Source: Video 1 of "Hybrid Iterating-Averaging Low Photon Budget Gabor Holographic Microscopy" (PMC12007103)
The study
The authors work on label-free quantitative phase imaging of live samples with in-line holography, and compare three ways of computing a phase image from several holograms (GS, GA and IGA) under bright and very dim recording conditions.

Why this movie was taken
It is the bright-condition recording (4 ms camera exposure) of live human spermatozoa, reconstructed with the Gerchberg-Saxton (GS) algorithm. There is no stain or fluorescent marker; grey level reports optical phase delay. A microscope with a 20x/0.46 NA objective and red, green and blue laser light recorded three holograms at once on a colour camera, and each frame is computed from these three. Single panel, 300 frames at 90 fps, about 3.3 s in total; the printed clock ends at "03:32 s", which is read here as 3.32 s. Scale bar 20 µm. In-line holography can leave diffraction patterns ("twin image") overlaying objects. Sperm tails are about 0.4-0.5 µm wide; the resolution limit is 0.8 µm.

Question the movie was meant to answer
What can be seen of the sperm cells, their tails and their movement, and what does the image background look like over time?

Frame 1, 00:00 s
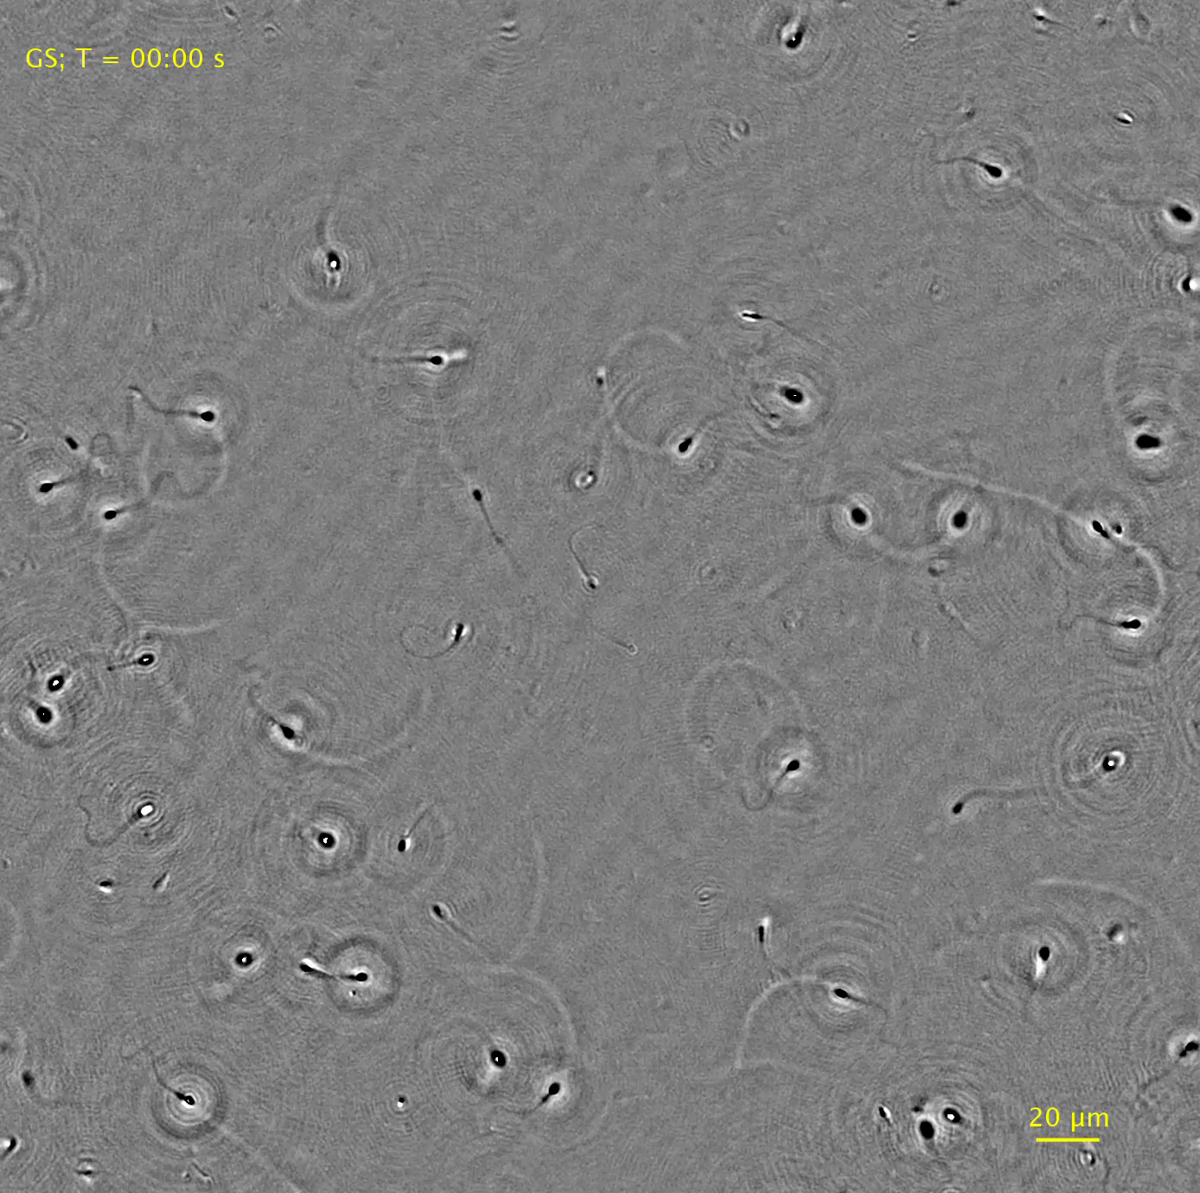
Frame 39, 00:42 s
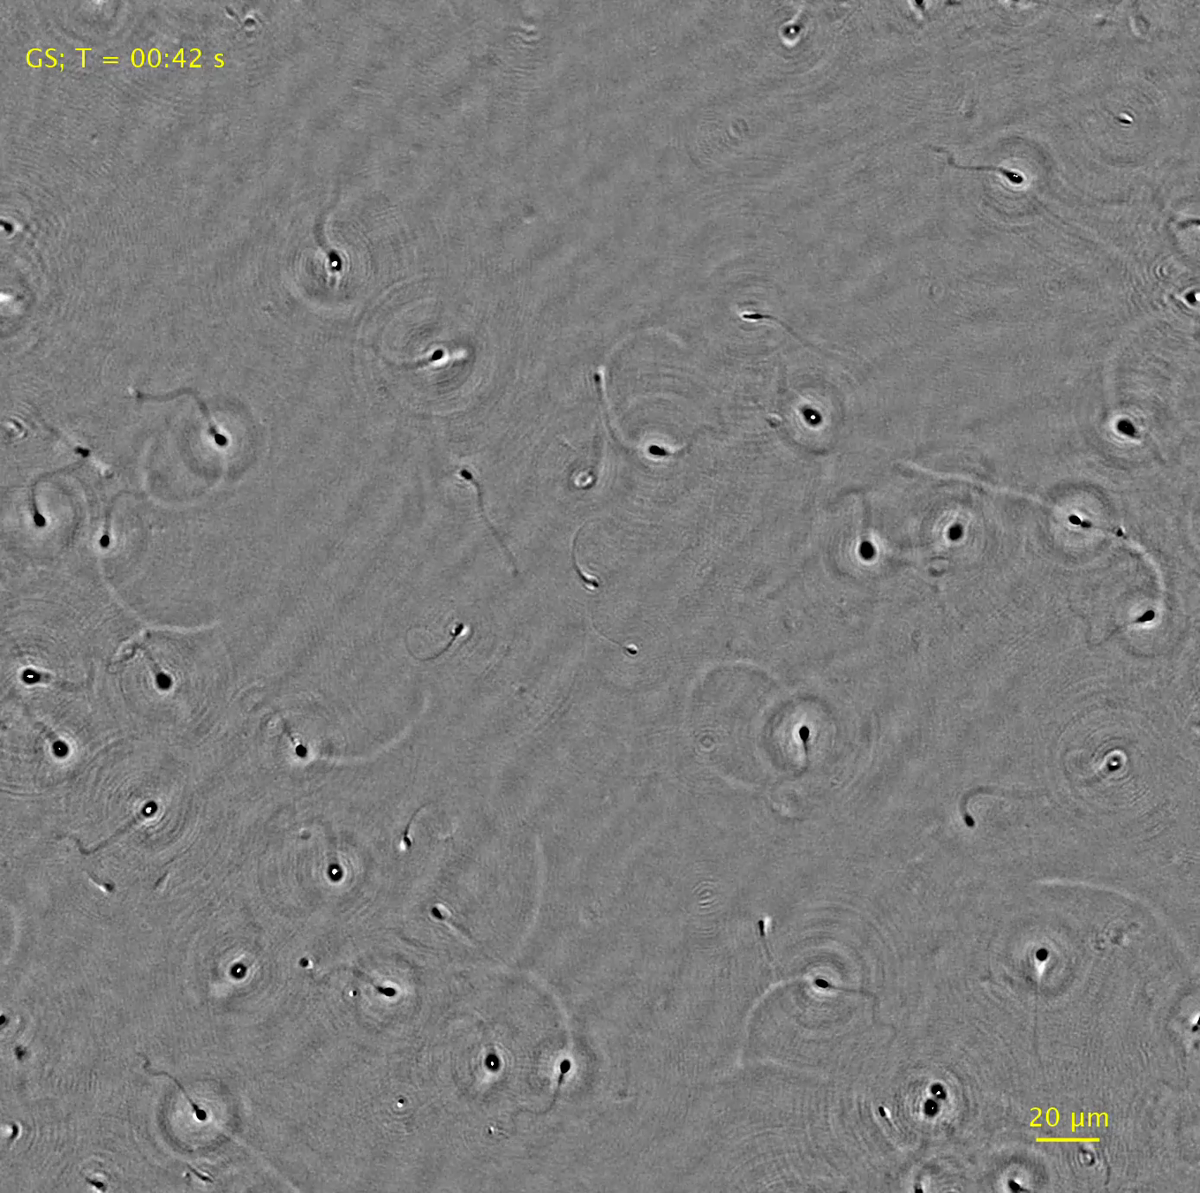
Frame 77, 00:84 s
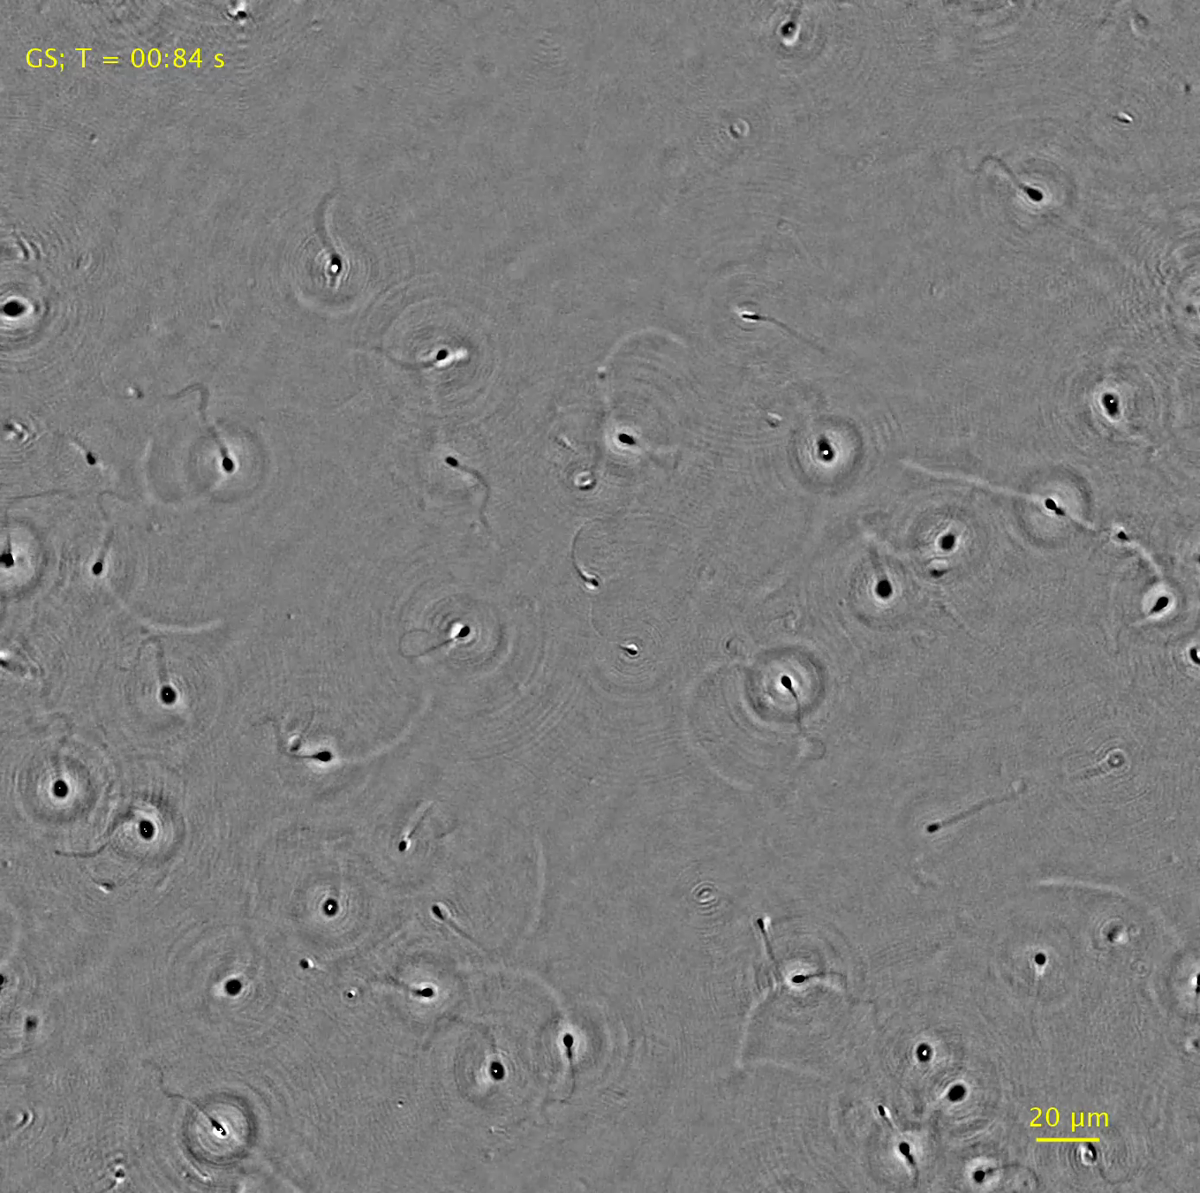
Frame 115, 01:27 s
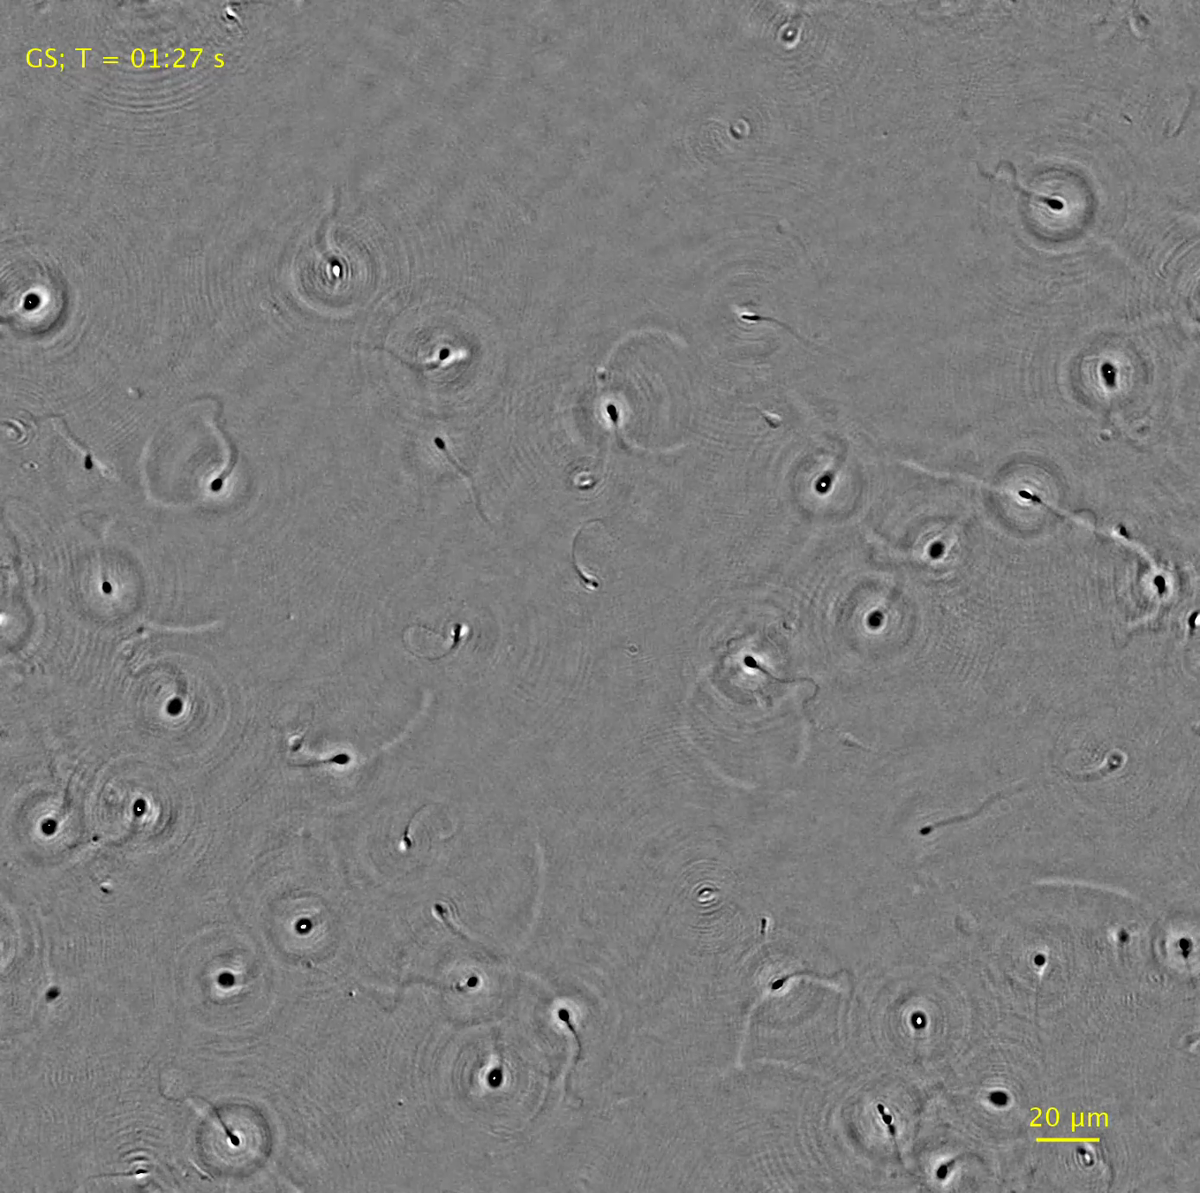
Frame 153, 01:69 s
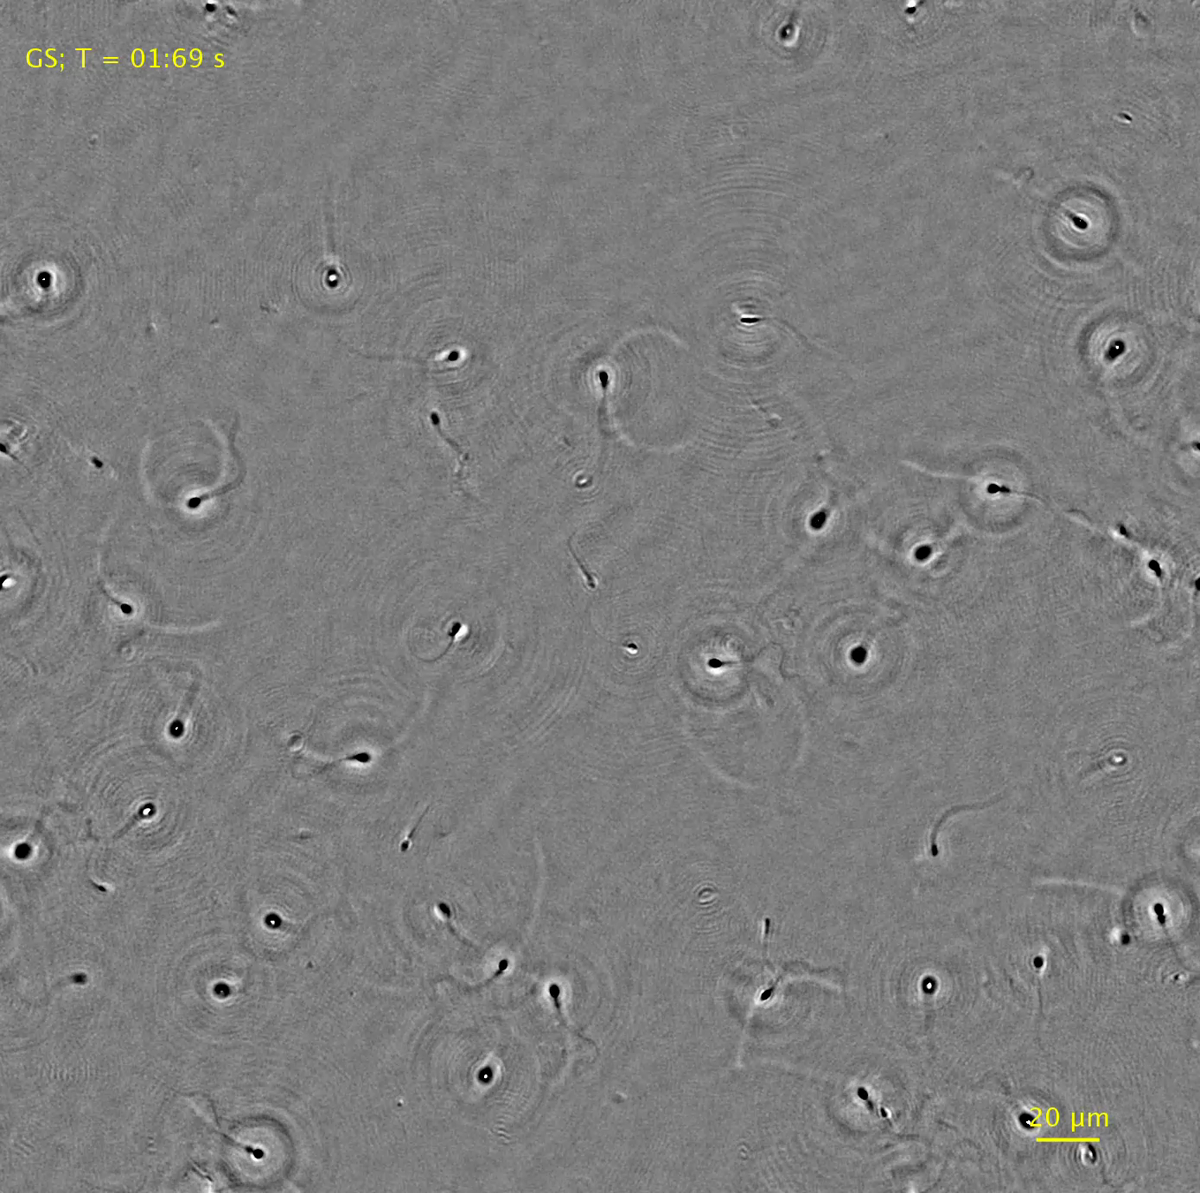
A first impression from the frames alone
A quiet, fixed sperm appears to switch its flagellum on part-way through the recording. In every sampled frame from 0.00 to 1.89 s this cell keeps the same thin bar-shaped head and the same gently curved tail. From about 1.97 s the head profile alternates between bar and dark compact forms, and the tail becomes wavy and different from frame to frame. By 3.1-3.3 s the tail has a deep kink. By rough contact-sheet estimate, the head shifts about 3 µm between about 2.6 and 3.1 s and then returns, as an elastic tether might allow. No swimmer touches it at 1.97 s. It is known that calcium and pH can gate axonemal dynein activity, so a quiescent-to-active switch is possible. That this cell switched on is my inference; it could instead have rolled a planar beat into view or lost an adhesion along its tail. My notes treated only the head flip and doubted the 'immotile' label; they did not describe an onset.

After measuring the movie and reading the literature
A stuck, quiet sperm suddenly starts beating slowly
One of 13 stationary human sperm in a 3.3-second film stayed nearly still for 1.9 seconds and then, within about 0.1 second, began sending large, slow bends down its tail; what triggered it is unknown.

This is one cell and one onset, and the trigger could not be tested: the movies give no depth refocusing and no calcium or pH signal. The movement itself is real. A sperm held near one place keeps an almost constant, gently curved tail for 1.9 s of a 3.3 s film, then starts making large bends. The change falls at frames 174-176. Head orientation varies by about 3.5° (sd) before and 21° after, with onset at frame 175 or 176 in all three reconstructions of the recording. Tail excursion grows from about 1 to 7 µm. Two bends run from head to tip at about 90 µm/s. The cell then pauses for about 0.3 s and bends again, deeply.

The supplement carries a warning: the average of all 300 frames was subtracted to delete immobile sperm, and the movie's temporal mean is indeed flat. A still cell is therefore faint and distorted, and a cell that never moved would be missing, so my count of 13 stationary tracks leaves out truly dead sperm. A constant cannot create the onset. Differences between well-separated frames show that the head really was narrow at first and wide later, so the cell also rolled.

Was it already beating out of view? My first test, above 4 Hz, was too weak for so slow a cell. In the slow band, power around head and rings is 8-20 before onset, like static debris (5-18), and 77-152 after, as in slow fixed cells (53-171). A hidden beat of comparable strength is unlikely. No debris patch jumps, and the nearest swimmer's head is 45 µm away.

Against a clean switch: the cell twitched near frames 60-75, its bend and position crept for about 0.7 s before the event, and it paused again. I favour an anchored, sluggish cell that beats in bursts. Its 2-3 Hz rhythm is far below the 20 Hz of tethered human sperm at 37 °C; the semen had been refrigerated. An adhesion giving way is the strongest rival and cannot be excluded.

Repeats are thin. One other cell in the film shows 1.3 s of stillness and then a twitch, under noisy conditions; 0 of 6 stationary tracks in the second recording do. The source paper does not mention the event. Arrest broken by short bursts is known in human sperm (PMC6736438), and reversible attachment and rolling in mouse. What remains new is a frame-by-frame view of one start from rest.

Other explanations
1) An adhesion on head or tail gives way (about 25%). For: the head rolls and moves ~3 µm at onset; slow bend growth over f105-173 looks like strain before a slip. Against: the tail was creeping, so not rigidly glued; a later pause has no visible new attachment; later swings are equally fast. Not excluded, and it can combine with the best explanation.
2) A beat already running along the line of sight, rolled into view (about 5%). For: the head was narrow before (2.5-4 px in differences between well-separated frames) and wide after (mostly 5.5-8.5 px), so it rolled. Against: slow and fast power before onset is at debris level; the narrow profile returns at f206-229 (minor axis 3.5-4.1 px) while the head swings. A weak beat could still hide, as depth was not tested.
3) Processing artefact (about 1%). The mean of 300 frames is subtracted (temporal mean image sd 1.1 grey against 11.6 in one frame). It distorts a still cell and leaves bright ghosts, but a constant cannot create a change in time.
4) Push by a swimmer, flow or stage (about 4%): nearest head 45 µm away, debris steady; an unseen tail or local flow remains possible.

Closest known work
Nearest: PMC6736438 (opened, passages): human sperm followed for 3-3.5 min switch behaviour spontaneously. A rare 'type 4' cell is arrested or twitching with a tight J-shaped midpiece, virtually immobilised for up to 20 s with 100-500 ms bursts, equated with the 'freeze' and 'freeze-flex' of Burkman 1984 (~7% of cells from normal semen; cited there, not read by me). Same: spontaneous arrest broken by brief activity. Differs: free-swimming, tight J; here anchored and gently curved. Left as new: only the frame-by-frame view of one start from rest, with a slow lead-in bend.
PMC4354980 (opened, passages): mouse sperm show reversible surface attachment and abrupt spontaneous rolling, the ingredients of rival 1; no anchored cell starting to beat in the passages read.
PMC5680276 (opened, passages): head-tethered human sperm beat at ~20 Hz at 37 °C; differs in being continuous and much faster.
PMC8812456 (abstract opening only): calcium oscillations with behaviour switching in human sperm.
PMC11560130 (abstract opening only): sperm standstill with midpiece changes, the opposite direction.

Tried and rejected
Frame-difference energy was dominated by late background fringes and passing swimmers, so head angle and tail tracing were used. Distal tail tracing (x=815) jumped and was dropped. Adding back the mean by a high percentile left ghosts; frame differences were used. My first hidden-beat test (>4 Hz) was too weak, because this cell has little power there even when active and slow fixed cell (405,843) gave only 6-15; it was replaced by the slow-band test, where debris also scores 5-18 so small beats would be missed. Of 12 other stationary tracks none switches at f174; (405,843) and (459,631) swing slowly throughout. (887,1113) seemed to switch off at ~f195, but its twitches coincide with a swimmer running over it. In the second recording (428,862) is quiet for 68 frames before a large angle change; the head is rounder there and its angle unreliable, so it was not counted. Quiet runs were also found without any later restart: (1120,531), and (390,616) in the second recording.

